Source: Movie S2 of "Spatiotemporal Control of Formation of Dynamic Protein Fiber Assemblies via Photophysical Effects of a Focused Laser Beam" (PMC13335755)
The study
The authors focus a continuous near-infrared laser (1064 nm) at the surface of small droplets of purified protein, with no cells present, and test what the beam's optical force and heating do to tubulin, the protein that builds microtubules.

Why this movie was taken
It is the fluorescence view of the basic experiment. The droplet holds 20 µM porcine brain tubulin with GTP in a water-based buffer, without kinesin or ATP. Part of the tubulin carries Alexa 488 (green, about 0.025 dye per tubulin), so green brightness reports where labelled tubulin is. The laser (1.0 W) is focused on the air/solution interface at the top of the droplet, switched on at t = 0 s and off at t = 120 s. Single panel, confocal fluorescence. The printed clock, apparently min:sec, runs from 00:06 to 03:17, frames about 4 s apart; whether its zero is exactly laser-on is not stated. No scale bar is visible in the frames supplied.

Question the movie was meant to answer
How does the distribution of labelled tubulin behave during irradiation and after the laser is stopped?

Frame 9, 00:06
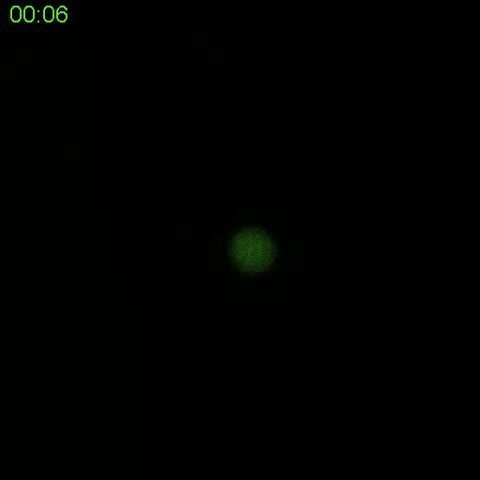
The system is a cell-free solution of αβ-tubulin dimers, the building blocks of microtubules. Only about one dye is present per forty dimers, so Alexa 488 reports where tubulin is but not whether it has polymerised. In other work, warm GTP-bound dimers add end to end and side by side to form microtubules, but new ones nucleate slowly at tens of micromolar, and the dimers otherwise diffuse freely and spread out evenly. With no kinesin or ATP, no motor can gather the protein. Any concentration must therefore come from the beam, through optical force on the protein, heating (in optical traps at this wavelength often 1 °C or more per 100 mW [PMC5700206]) that drives flow or changes assembly, or trapping at the air/solution interface. The experiment asks whether tubulin collects at the focus, and whether it stays once the laser stops.

No labelled tubulin registers in this section for the 30 seconds before the clock's zero. A small spot appears at 00:01 and more than doubles in diameter by 00:06, so zero almost certainly marks laser-on and the beam makes this patch; it is not a droplet top already lying in the section. The patch is round and soft-edged, with no filaments or dense core resolved. The beam could be gathering tubulin at the focus, with the surrounding solution too dim to register, or raising the liquid surface into the section. A paired transmission view of the same droplet shows a faint textured disc in the same place, which leans toward gathered material.

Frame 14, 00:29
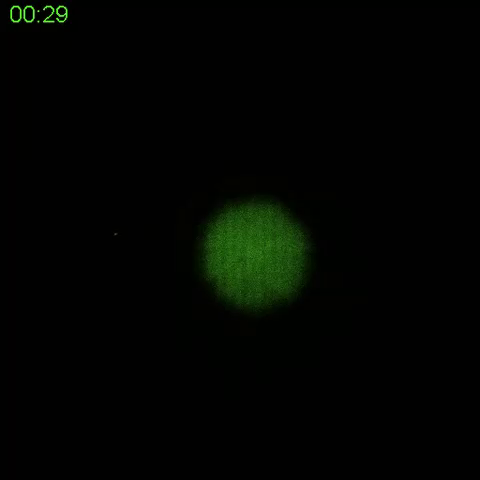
The region rich in labelled tubulin spreads outward, its diameter growing about 2.4-fold (area between five- and sixfold) in 23 seconds with the laser on. It first dims as it widens, until about 00:15, then brightens steadily past its starting level, so total signal rises faster than area. Simple diffusion of a fixed amount of protein would keep diluting it, so more labelled tubulin must be entering the imaged layer. Heat-driven flow could carry dimers to the interface faster than they disperse, though no flow is visible.

Tubulin signal falls only gently from the centre toward the edge, without the sharp peak expected from trapping only at a tight focus. The protein therefore collects over an area much wider than a focal spot.

Brightness growth alone could still come from a liquid surface rising through the section. The paired transmission view argues for material instead: the disc there carries coarse radial streaks from a dark core to its margin, which a smooth liquid dome would not show. Radial streaks suggest that tubulin is ordering outward from the focus, perhaps as bundled polymer, but neither view resolves single filaments and streaks could also be wrinkles in a protein film.

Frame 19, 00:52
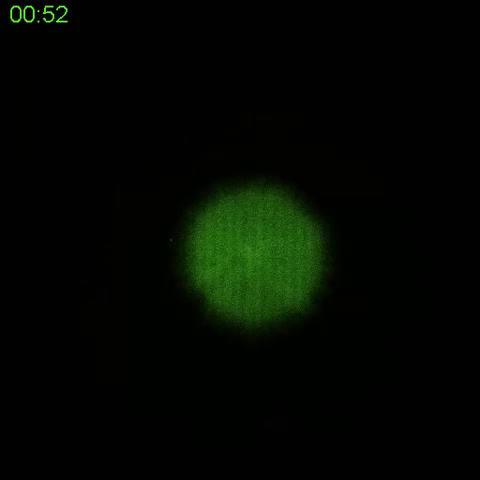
The region rich in labelled tubulin keeps expanding, its diameter rising by about a third and its area by roughly 1.75-fold. Area gained is similar to the previous interval, so growth is roughly linear in area, as a steady supply of protein filling an even layer would give.

The brightness of the whole patch peaks near 00:33, falls until about 00:47 and partly recovers, so brightness alone is a poor measure of protein entry. Tubulin stays modestly brighter over a broad centre, without a dense core. Fine radial streaks begin to show at the margin, and in the paired transmission view the matching streaks lengthen as the disc widens. A smooth liquid dome rising through the section would not do this, so the layer more probably holds structured protein. Single filaments are not resolved.

A lone speck suggests flow in the surrounding liquid: it travels toward the patch, speeding up from about 1 to nearly 5 of its early frame-to-frame steps, and is just outside the edge by 00:52. It probably acts as a tracer carried by converging, heat-driven flow along the surface or below it, although direct optical pulling is possible. If it is suspended in the imaged layer, the dark surroundings contain liquid, which favours accumulation over a dome in air.

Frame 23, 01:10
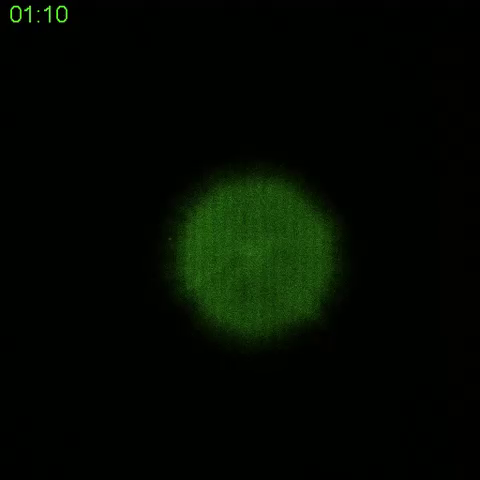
The region rich in labelled tubulin keeps widening at an undiminished rate: its diameter rises about 15–20% and its area by a third or slightly more in 18 seconds, so the area gained per second is about the same as before. The whole patch nearly holds its brightness until about 01:01, then dims through 01:10. Total signal climbs until about 01:05 and then slips back, ending only slightly above its 00:52 level, so little net labelled tubulin seems to enter the imaged layer late in this interval. Bleaching or a shift in focal height would look similar.

The margin now shows clear radial streaks. In the paired transmission view the streaks inside the disc barely shift while the margin advances several times farther, so the layer probably grows mainly by adding tubulin at its rim rather than by sliding outward as a whole. A faint brighter centre persists, too weak to show trapping only at the focus, and single filaments are not resolved.

The speck has stopped, and the patch's soft edge advances up to it without pushing it outward or drawing it in. This weakens my earlier case for steady converging flow at this distance, and fits a particle stuck at the interface or at the sheet's outer fringe while the rim grows toward it.

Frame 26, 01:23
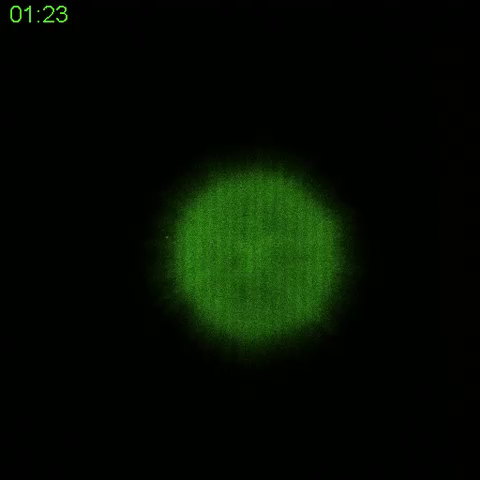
Labelled tubulin still occupies a widening layer, and expansion now slows: the diameter rises about 8% and the area roughly a sixth in 13 seconds. Signal across the whole layer first dips, near 01:14, then climbs by 01:23 to about 30% above its 01:10 level. Similar dips came near 00:15 and 00:47, so the dimming in my last note was not lasting thinning or bleaching. Because centre and margin change together while the edge advances smoothly, these swings probably reflect focal height, illumination or detection more than pulses of protein, although renewed supply to the layer could contribute to the latest rise.

The speck creeps outward, but less than the advancing edge, which is overtaking it. It is therefore not simply pushed by the boundary. Rim growth past a nearly fixed particle, with slight outward stretching or surface flow, fits better.

Tubulin at the margin keeps its radial streaks, and a zone just inside the margin is now slightly brighter than the mid-interior. A faint central brightening persists. In the paired transmission view a round, sharply outlined body marks the focus and enlarges; it could be a bubble or a dense droplet, and fluorescence shows no matching dense core. Single filaments are not resolved.

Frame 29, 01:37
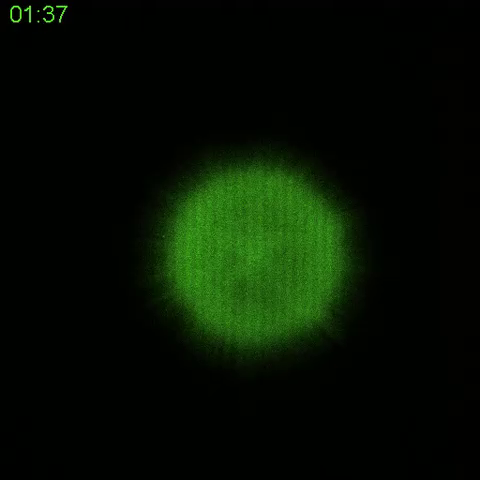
Labelled tubulin continues to fill a broad layer, whose diameter grows about 7% and area roughly an eighth to a seventh in 14 seconds. The layer also brightens, with the clearest gain by 01:37, so its total signal rises by about a third, faster than its area. Protein spreading without resupply would dim, so this fits tubulin still entering the imaged layer, perhaps carried by heat-driven flow or concentrated by evaporation at the warmed interface. Given the earlier swings, a change in focal height or detection could explain the brightening just as well.

The layer is becoming less uniform: tubulin signal just inside the margin is now nearly a tenth stronger than in the mid-interior, with a faint bright centre and a dimmer zone that persists off-centre. Growth concentrated at the rim, or outward surface flow, could leave protein near the margin. Fine radial streaks fringe the edge and match the streaks of the disc in the paired transmission view, so this fringe is ordered material rather than a diffusing halo. Bundled polymer radiating from the focus would look like this, but single filaments are not resolved.

The speck dims and creeps slightly farther outward as the margin reaches it, again giving no support for inward flow.

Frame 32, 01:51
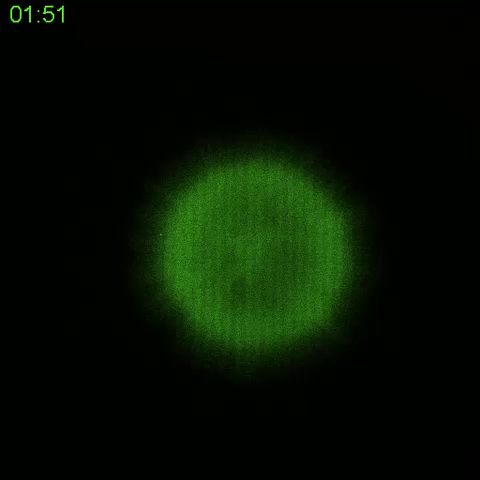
Labelled tubulin is shifting further from a nearly even layer toward a ring, because signal falls by about a quarter across the interior but only about a seventh just inside the margin. The layer widens about 8% (area nearly a fifth) in 14 seconds with the laser on. Its total signal changes little, so the wider rim almost makes up for the dimmer interior. The brightening at 01:37 did not last, and my suggestion of continued resupply loses support.

Unlike the earlier swings, this loss is uneven and progressive, so whole-field detection changes cannot fully explain it. Outward surface flow or heat-driven migration could be moving tubulin away from the warm interior; bleaching or heat-reduced dye emission could also contribute. Alternatively, a sheet bowed by the warmed surface would have its centre leave the optical section first.

The faint central brightening weakens and an off-centre dim spot becomes distinct, perhaps a local gap in protein or an obstruction. The speck creeps slightly outward but now lies within the advancing margin rather than outside it. Radial streaks still fringe that margin and match those of the sheet in transmission, although single filaments are not resolved.

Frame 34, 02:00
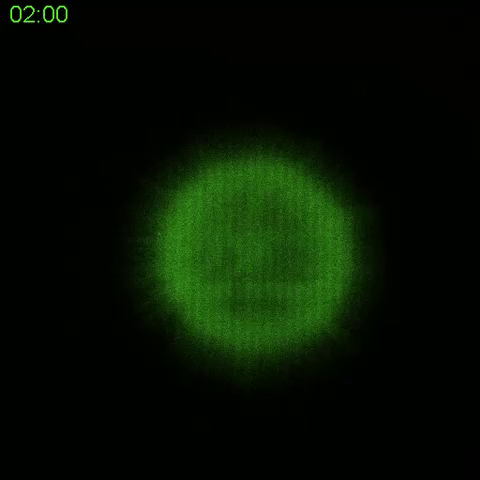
Labelled tubulin now forms a clearer ring, as signal in the interior ends lower while the zone inside the margin roughly holds, after a brief shared rise at 01:55. The margin also advances a few percent in 9 seconds and keeps its radial streaks. Fading with no loss at the edge argues against a whole-field drop in detection, but it still fits outward transport, dye loss or heat dimming in the warm centre, or a bowed sheet leaving the section at its middle.

The clock now matches the planned laser-off time. Within the 02:00 frame, interior tubulin signal steps up by roughly a tenth along a straight line across the disc, and the off-centre dim area appears abruptly farther out beyond it. Protein would not redistribute along a straight edge, so emission or optics probably changed during the line-by-line scan. In the paired transmission frame the streaked sheet lies in its previous position on both sides of that line, so it had not yet moved. The beam stopping, with cooling making Alexa 488 emit more, would fit, but a scan glitch remains possible.

The speck stays near the margin and is hard to follow within it. No dense core or single filaments are resolved.

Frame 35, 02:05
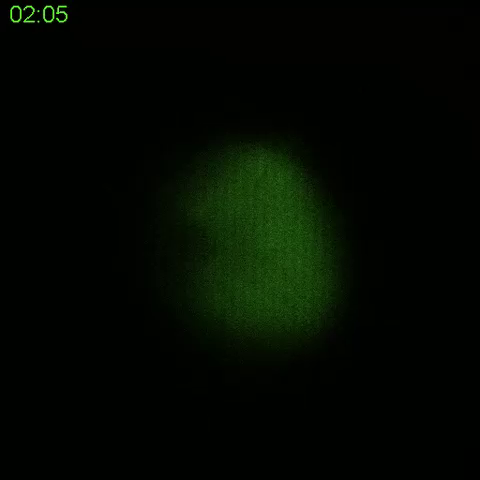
The tubulin pattern built up during irradiation collapses within about five seconds, as the laser stops. The ring is gone: labelled tubulin is now a dimmer, smaller, lopsided patch with less than half its former total signal, one flank almost lost and the opposite side brightest. A real change therefore probably began around the 02:00 scan, making an isolated scan glitch less likely.

Diffusion should soften a ring fairly evenly around its circumference, so one-sided loss at this speed points to a layer moving out of the section. The paired transmission view supports this: the streaked sheet is still there, but a thick dark arc now bounds the flank where fluorescence was lost, as if that side were bending out of focus. Loss of optical force and heating would let the interface relax quickly and could leave a sheet tilted or buckled. Simple recovery from heat-dimmed dye is not enough, since cooling should usually brighten Alexa 488, yet even much of the interior dims.

Tubulin has thus probably left the imaged layer without being diluted in the droplet. The round body at the focus in transmission has also vanished, so it depended on the beam. Single filaments are not resolved here, so microtubule disassembly cannot be inferred, and the surviving streaks argue against rapid dissolution.

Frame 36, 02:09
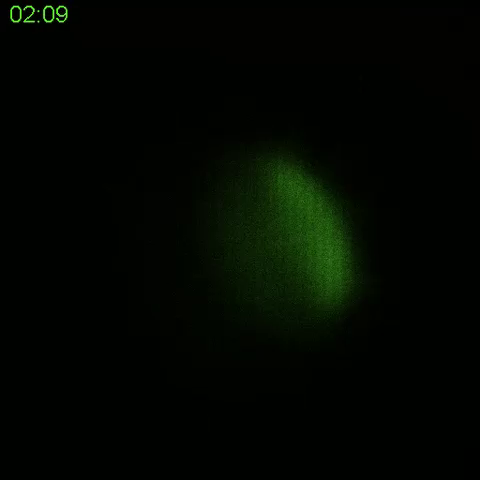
With the laser off, labelled tubulin keeps leaving the imaged layer in one direction. Within about four seconds the broad lopsided patch becomes a crescent along the flank that was already brightest at 02:05, while the rest fades to a faint haze. The loss has swept across from the opposite flank. The crescent's outer edge also moves outward, and its signal rises modestly while total signal drops by nearly a third.

Diffusion would blur this band rather than sharpen it, so bulk movement or a change in shape is more likely. The crescent's small gain looks too little to account for the signal lost elsewhere, so much of the protein probably left the optical section. In the paired transmission view the sheet survives: a broad dark, curved band has moved in from the lost flank to near the former centre, and radial streaks still run from it toward the bright crescent. This fits a coherent sheet folding or rolling over along that band, so that only the far flank still lies in focus. A symmetric dome simply sinking would shrink toward its centre and fits poorly.

The streaks show that the sheet keeps its radial texture, but single filaments are not resolved and the assembly state remains unproven.

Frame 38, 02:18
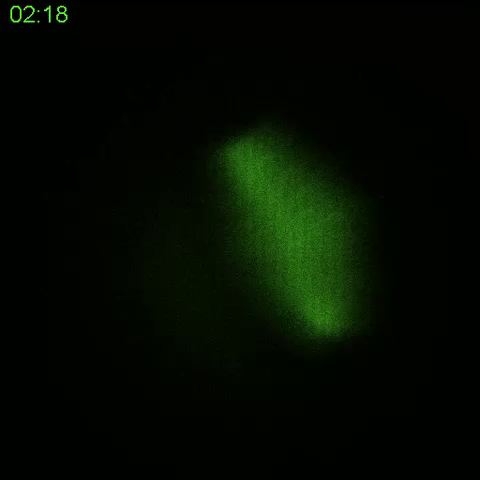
The one-way loss of labelled tubulin has stopped: with the laser off, signal is returning to the imaged layer, and it stays along the same flank. Total signal doubles in nine seconds. By 02:14 the crescent is longer and brighter with its shape largely kept. By 02:18 it has become a wider, straighter band, longer again, with fairly even signal along it and a small bright patch toward the lower end. Its inner side has moved back toward the former centre. My last note's steady exit was therefore only a brief phase.

Optical force can no longer be gathering protein with the beam off, and diffusion alone would not lengthen and brighten a band in nine seconds. More probably, the folded tubulin sheet is changing tilt or height as the droplet relaxes, so that more of it lies in the optical section. The paired transmission view agrees: the dark fold shifts only slightly, while the streaked sheet beside it, where the fluorescence is, becomes better focused. The outer edge has softened, and only a very faint haze marks the opposite side.

The band's elongation is not evidence of microtubule alignment, because the streaks in transmission run across it rather than along it.

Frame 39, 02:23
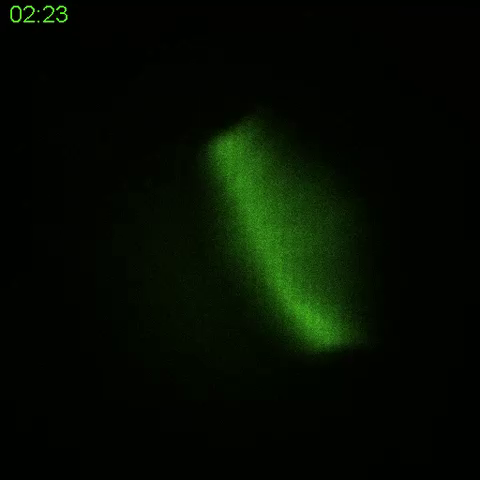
With the laser off, labelled tubulin now registers along a different line of the folded sheet rather than simply returning to the imaged layer. In five seconds, signal concentrates into a narrower, slightly brighter ridge along the inner side, while the outer side fades to a haze that still marks the former flank. The ridge's middle moves toward the former centre and its ends stay bright, so it now bows inward, opposite to the outward-bowed crescent at 02:09.

Diffusion would broaden this ridge, so movement or deformation must still be outpacing it more than 20 seconds after laser-off. In the paired transmission view the dark fold hardly moves over these five seconds and has the same inward bow. The ridge is therefore approaching the fold, which explains the reversed curvature: the outer crescent followed the disc's original rim, and the ridge follows the fold. This favours a tilted sheet sinking or rotating through the section over a return flow sweeping protein inward.

A layer that holds a fold and its radial streaks must be cohesive, by gelation, cross-linking or polymerisation. Single filaments are not resolved to say which.

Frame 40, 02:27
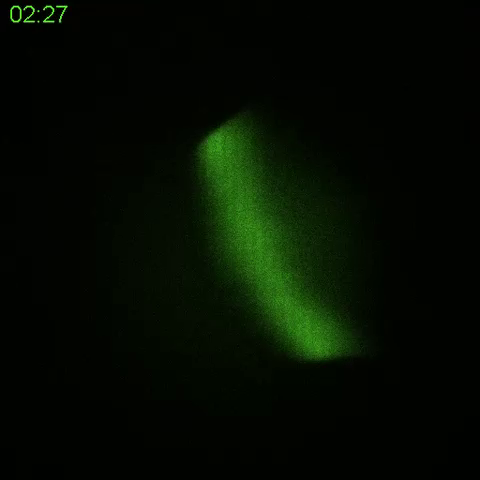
With the laser off, the line of in-focus tubulin keeps shifting toward the former centre. In four seconds the band moves inward by roughly a third of its width, keeps its inward bow, and leaves much less haze on the outer flank. Its signal evens out along the length rather than rising overall, so tubulin is not obviously becoming more concentrated.

The fold in the paired transmission view stays where it was at 02:23, while the outer part of the sheet there loses focus. The labelled protein is therefore probably not sweeping inward as a body. The section is meeting the sheet ever closer to its fold, as expected if the sheet hangs at a slant and sinks or rotates.

The two ends are now more sharply cut off, and slightly farther apart, while the long sides stay soft. Freely diffusing dimers would not keep such abrupt ends inside a liquid, so the tubulin probably occupies a cohesive sheet with real edges. The ends coincide with sharp lines in transmission, which could be where the sheet's edge turns over.

A cohesive film need not be polymerised, and single filaments are not resolved.

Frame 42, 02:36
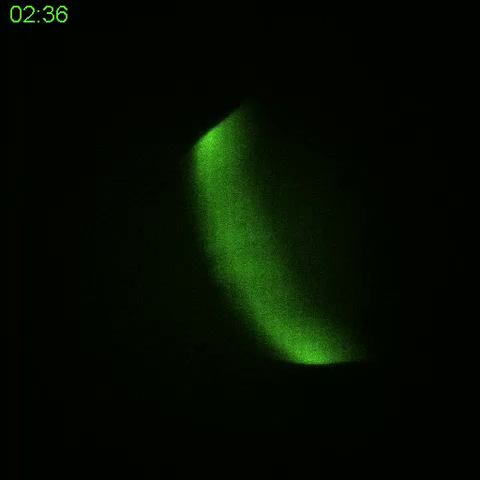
With the laser off, the in-focus line of tubulin still shifts toward the former centre, but more slowly: in nine seconds the band's middle moves by about a third of its width, roughly the distance it covered in the previous four. Its ends move slightly less, so the inward bow deepens. It now lies on the fold seen in the paired transmission view, which has stayed in place while its dark line sharpened. The bend itself has therefore come into the optical section, and the disturbance set off by laser-off is dying away.

Tubulin signal rises again at both ends, so the evening-out I noted at 02:27 was brief. The inner side and cut ends sharpen while the outer haze fades. Free diffusion would blur these boundaries, so a cohesive sheet remains more likely. The bright ends could be accumulated protein, or places where the sheet folds or steepens and puts more tubulin within the optical section; sharp lines at the same ends in transmission favour the folding.

Single filaments are not resolved. Fine streaks cross the fold in transmission, so the sheet keeps an internal grain, but persistence of the layer does not by itself show polymerisation.

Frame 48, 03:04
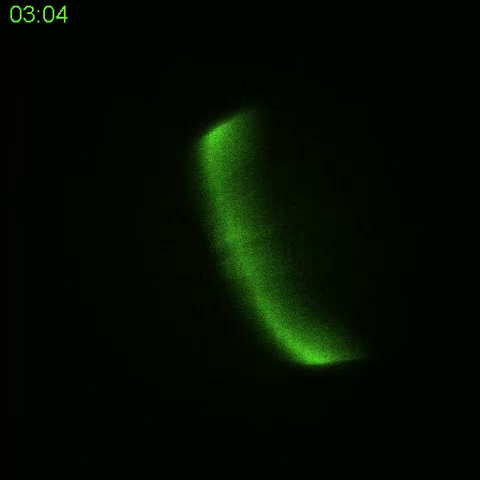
With the laser off for about a minute, the labelled tubulin has nearly settled. The inward shift of my last note has ended: the band's middle stops advancing and its inner edge backs off very slightly, while the lower end stays almost fixed. Most narrowing comes early, by 02:41, as the outer side fades and leaves a ridge along the inner side; afterwards the shape changes only slowly.

During that narrowing the ridge brightens, most at its ends, and total signal holds, so the same amount of labelled tubulin registers in a thinner strip, as when a sheet is met more steeply at its bend. From about 02:46 total signal then falls slowly, with no change in shape to match, which fits bleaching or slow drift out of the section. The stable ridge and cut ends favour a cohesive sheet at rest over continuing flow.

A faint notch, clear from about 02:41, crosses the inner edge near mid-length and stays in place. Fine streaks cross the fold there in the paired transmission view, so it is probably a crease or a gap between bundles in the sheet, though an obstruction in the light path would also stay fixed. Single filaments are not resolved, so gelation or polymerisation remains untested.

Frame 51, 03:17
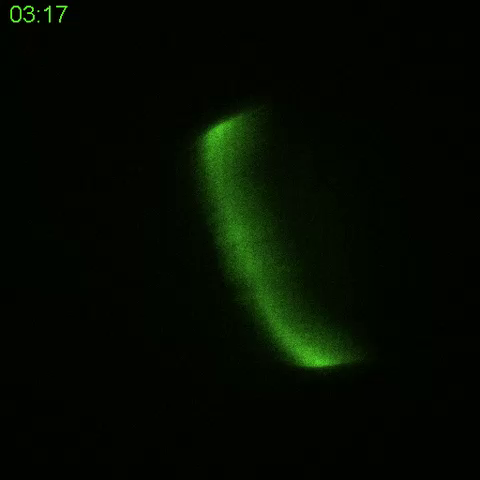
With the laser off for over a minute, the labelled tubulin holds almost the same curved ridge for 13 seconds, so the sheet is close to a mechanical rest state. Only a slow residual remains: the ridge dims by roughly a tenth, its middle backs off a little toward the outer flank, and its ends move very slightly apart. This could be the sheet settling through the optical section, with some bleaching.

Tubulin does not return to the broad layer or ring seen under irradiation, nor does it visibly disperse. A still liquid surface could also keep an unchanging outline, but the paired transmission view shows a folded sheet in the same place with fine streaks still crossing it. A cohesive tubulin sheet that outlives the beam is therefore the better reading.

The notch near mid-length becomes harder to follow, weakening the case for a deep crease. The sheet appeared only after laser-on in a section where no tubulin registered before, which favours local enrichment, although the degree cannot be measured against a background that reads as black. With single filaments not resolved, fluorescence alone does not establish polymerisation.

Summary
The system is purified tubulin with GTP, so without motors any redistribution must come from the laser's force or heating, the droplet interface, diffusion or assembly. No labelled tubulin registers in this section before laser-on; a spot appears at 00:01. From 00:06 to 01:23 it becomes a round layer whose diameter grows about fourfold (area about sixteenfold), while brightness fluctuates but ends higher. Growth continues more slowly to 02:00, with radial streaks at the margin, and a ring develops as the interior fades, perhaps through outward transport, dye loss, heat dimming or bowing of the layer. A paired transmission view of the same droplet shows that the layer is a radially streaked disc.

At laser-off, within the 02:00 frame, the pattern changes. By 02:05 it is a lopsided patch, and by 02:09 a crescent along one flank, while the streaked sheet survives in transmission and folds. The fluorescent band then shifts onto the nearly stationary fold by 02:36 and lasts as a ridge until 03:17. A cohesive tubulin sheet folding and tilting through the optical section explains this best. Single filaments are not resolved, so the movie by itself does not prove polymerisation.

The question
Largely answered for distribution. During irradiation, labelled tubulin occupies an expanding layer that appears only with the beam (00:01, 00:06, 01:23) and becomes a ring with a radially streaked margin by 02:00. After the stop it neither keeps that shape nor visibly disperses: in focus it becomes one-sided (02:05, 02:09), then an inward-bowed band (02:23), and persists as a ridge for over a minute (03:17). The apparent loss and return of signal is mostly the sheet leaving and re-entering the section. Tubulin is probably enriched in the sheet, but one optical section with a black background cannot give the degree. The clock, which runs from before laser-on, and the abrupt change at 02:00–02:05 agree on laser-off at 02:00.

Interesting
1. The ridge at 03:17 spans only about 1.1 to 1.3 times the layer's diameter at 02:00, depending on how much of the faint fringe is counted. Its length therefore needs little growth or stretching beyond the disc present at laser-off. A sheet folded near its middle would give roughly such a length. Confidence is moderate. Fast z-stacks would test it.

2. The sheet keeps its fold, cut ends and fine streaks after the beam stops, so it is probably cohesive. In another droplet of the study, a similar growing disc gives a four-lobed cross, as radially ordered, birefringent material does between crossed polarisers. Bundled microtubules are thus a good candidate, and a wrinkled or gelled film the main alternative. Cooling, GDP-tubulin or nocodazole would test whether microtubules hold it together, and photobleaching recovery whether it is solid.

3. A lone speck first accelerates toward the layer, then stops, and the rim grows past it, while streaks inside the disc hardly shift after about 00:52. Growth then is probably by addition at the rim, with flow in the surrounding liquid delivering protein earlier. Confidence is moderate to low, since one particle was followed. Tracer beads and dye-labelled albumin would separate flow from tubulin-specific assembly.

